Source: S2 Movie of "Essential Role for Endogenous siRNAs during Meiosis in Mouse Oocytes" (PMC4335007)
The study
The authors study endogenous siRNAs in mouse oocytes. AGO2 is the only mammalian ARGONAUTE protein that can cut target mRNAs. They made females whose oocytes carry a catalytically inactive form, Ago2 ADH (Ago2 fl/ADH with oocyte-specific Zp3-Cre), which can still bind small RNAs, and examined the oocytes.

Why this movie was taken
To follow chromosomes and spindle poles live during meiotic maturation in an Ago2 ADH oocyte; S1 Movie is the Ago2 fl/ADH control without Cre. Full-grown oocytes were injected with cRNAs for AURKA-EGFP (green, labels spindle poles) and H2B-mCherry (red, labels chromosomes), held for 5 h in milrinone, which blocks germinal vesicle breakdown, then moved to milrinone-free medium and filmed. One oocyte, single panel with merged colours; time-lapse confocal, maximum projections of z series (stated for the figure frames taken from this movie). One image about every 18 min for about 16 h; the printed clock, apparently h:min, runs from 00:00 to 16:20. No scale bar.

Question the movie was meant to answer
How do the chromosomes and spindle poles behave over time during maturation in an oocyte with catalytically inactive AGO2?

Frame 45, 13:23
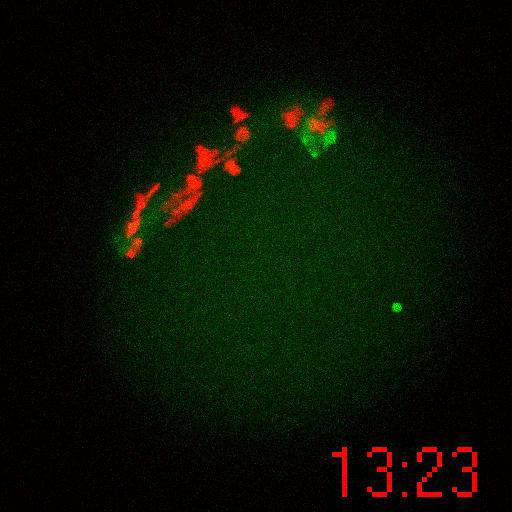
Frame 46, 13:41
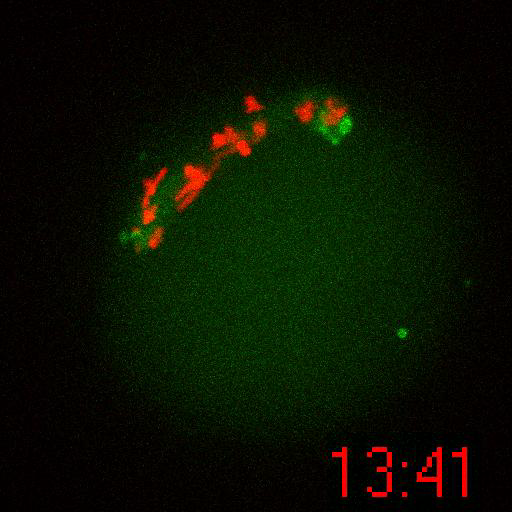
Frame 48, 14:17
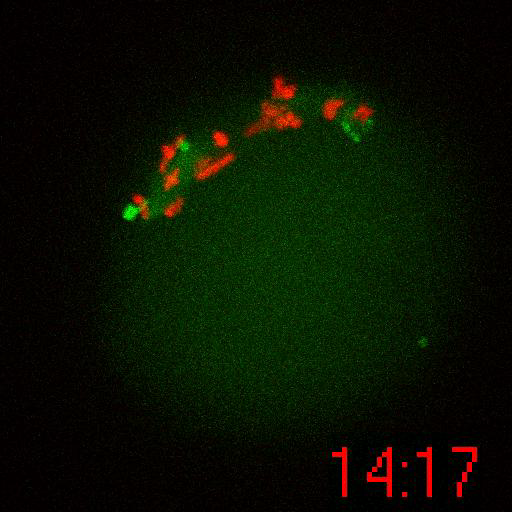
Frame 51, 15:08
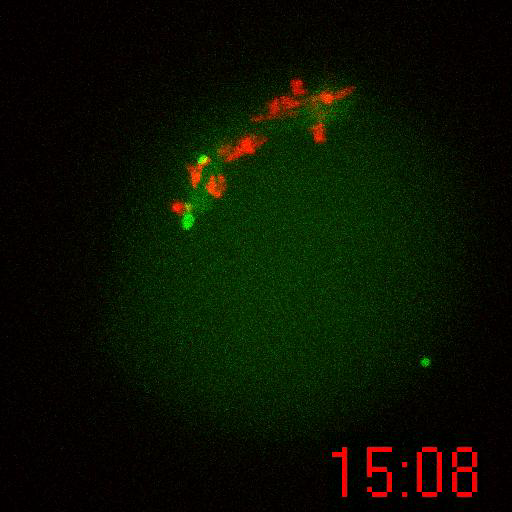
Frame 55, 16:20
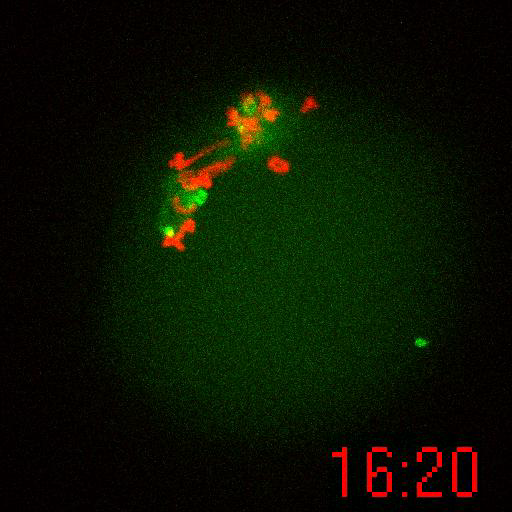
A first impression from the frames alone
Two AURKA foci flank a few bivalents in a hazy zone, resembling a short secondary spindle within the pole region. Seen: at 14:17 to 15:08 two distinct foci lie at opposite ends of a small AURKA haze containing several bivalents, one arched, while the other bivalents lie outside it. By 15:44 the foci are close together and at 16:20 apart again in a new arrangement. Inference: after the pole fragmented, local MTOCs may have built a small bipolar unit around stranded chromosomes. Reorganization into subspindles would explain why the chromosome groups separate without anaphase. An ordinary split pole viewed during rolling would look similar.

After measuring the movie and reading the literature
Split spindle pole, not clearly a second spindle
In one mutant egg cell, one end of the overlong spindle late on shows two bright pole bodies with a few chromosomes between them; a normal cell's pole can look similar, so a separate small spindle is possible but not shown.

The tests that would decide this, microtubules, kinetochores and depth, cannot be run on merged projections, and a measurement meant to show one continuous spindle came out empty. So the question whether this is a second spindle stays open.

A mouse oocyte builds its spindle without centrosomes, by gathering many small microtubule-organizing bodies into two poles. In this oocyte with slicer-dead AGO2 the spindle is long, lies along the cell edge, and its chromosomes stay scattered, as the authors say. The first reader saw two late pole bodies flanking a few bivalents at one end.

The sighting is real, in one event in one oocyte. Two foci are there in 9 of 9 frames from 13:59 (frames 47-55), and two or three chromosome patches lie between them in 5 of 5 frames 48-52. Spacing falls from 83 to 19 pixels and returns to 43.

I favour a split pole, at about 55%. That end was already hazy in 19 of 19 frames before the second focus appeared. In the control, the same side of a normal spindle shows two foci in 18 of 18 frames, with chromosome between them in 10 of 18, and that oocyte divides. Depth changes are likely, since the compact body fades and returns around frames 43-48.

Several measurements go against me. Spacing exceeds the control's largest, 63 pixels, in 4 of 9 frames; the haze brightens and extends during the event; no band across the waist rises above cytoplasm, though that gap also exists before the event. The pair starts near the long axis, and if the foci keep their identity it turns about 180 degrees while the chromosome array turns about 20. I therefore raise a true subspindle to about 25% and overlay in projection to about 20%. Cause, including any role of AGO2 in this event, is untested.

It does not repeat: 0 of 1 other mutant oocyte and 0 of 1 control show it, although the control has the look-alike.

The paper partly has it. Figure 3L matches the 13:59 frame by eye, with the second focus visible but not discussed. Figure 2C and D show small separate bundles carrying stranded chromosomes, one oocyte per genotype, and the text cites multiple disorganized spindles in Dicer nulls. Multipolar or unfocused poles in mouse oocytes are known from other defects. Only the live sequence after 13:59 would be new, and three-dimensional tubulin imaging of more mutant oocytes would be needed to give it meaning.

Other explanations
1. A true short bipolar subspindle: about 25% (raised after). For: two foci at the ends of a brightening hazy segment, 2-3 chromosome patches inside in 5 of 5 frames, no measurable waist band, larger turning of the pair, and separate microtubule bundles with stranded chromosomes in fixed Ago2 ADH and null oocytes. Against: no microtubule marker; the waist gap predates the event; spacing collapses to 19 px; control look-alike; 0 of 1 other mutant oocyte.
2. Overlay in projection of an MTOC at another depth, or one entering the imaged depth: about 20%. For: maximum projection, compact body fading and returning in 43-48, a faint off-spindle dot near (142,156) in frame 46, free MTOCs in all three movies. Against: the second focus stays with the haze for 9 of 9 frames.
3. Noise, compression or duplicated frames: below 1%.

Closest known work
Nearest: PMC4335007 (source, opened). Same genotype and stage; Fig 2C-D show separate bundles with stranded chromosomes in fixed cells and Fig 3L the start of this event. Left as new: only the live sequence after 13:59, in one oocyte, of uncertain meaning.
PMC2736168 (opened): Ago2-deficient oocytes have abnormal spindles and unclustered chromosomes, like Dicer; fixed only.
PMC8102010 (opened): MTOCs fragment, sort and cluster into two poles; cites multipolar spindles when AURKC is kept off MTOCs and multiple poles after AURKA inhibition. Same kind of pole failure, other cause.
PMC8586017 (opened): Cenp-V null oocytes show multipolar spindles and unfocused poles. Other gene.
PMC4501430 (abstract only). PMC5797964 and PMC6168266 (opened by keyword, no matching passages). PMC1820942 (Dicer paper by memory): not in the open collection, so original Dicer images were unchecked.

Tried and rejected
My earlier statement that a band still joins both ends was tested and not supported by measurement; it stays as an impression by eye. An automatic scan for foci pairs joined by haze with chromosomes between was not specific (27 pairs in S1, 3 in S3, 70 in the main movie) and missed frames 48-49. An earlier version gave no output. Focus intensity could not settle identity across frame 53. In the control count some pairs may include sub-peaks or, in frame 29, a neighbouring free MTOC (the 63 px value); without that frame the largest spacing is 49 px, which makes the 83 px here more unusual.

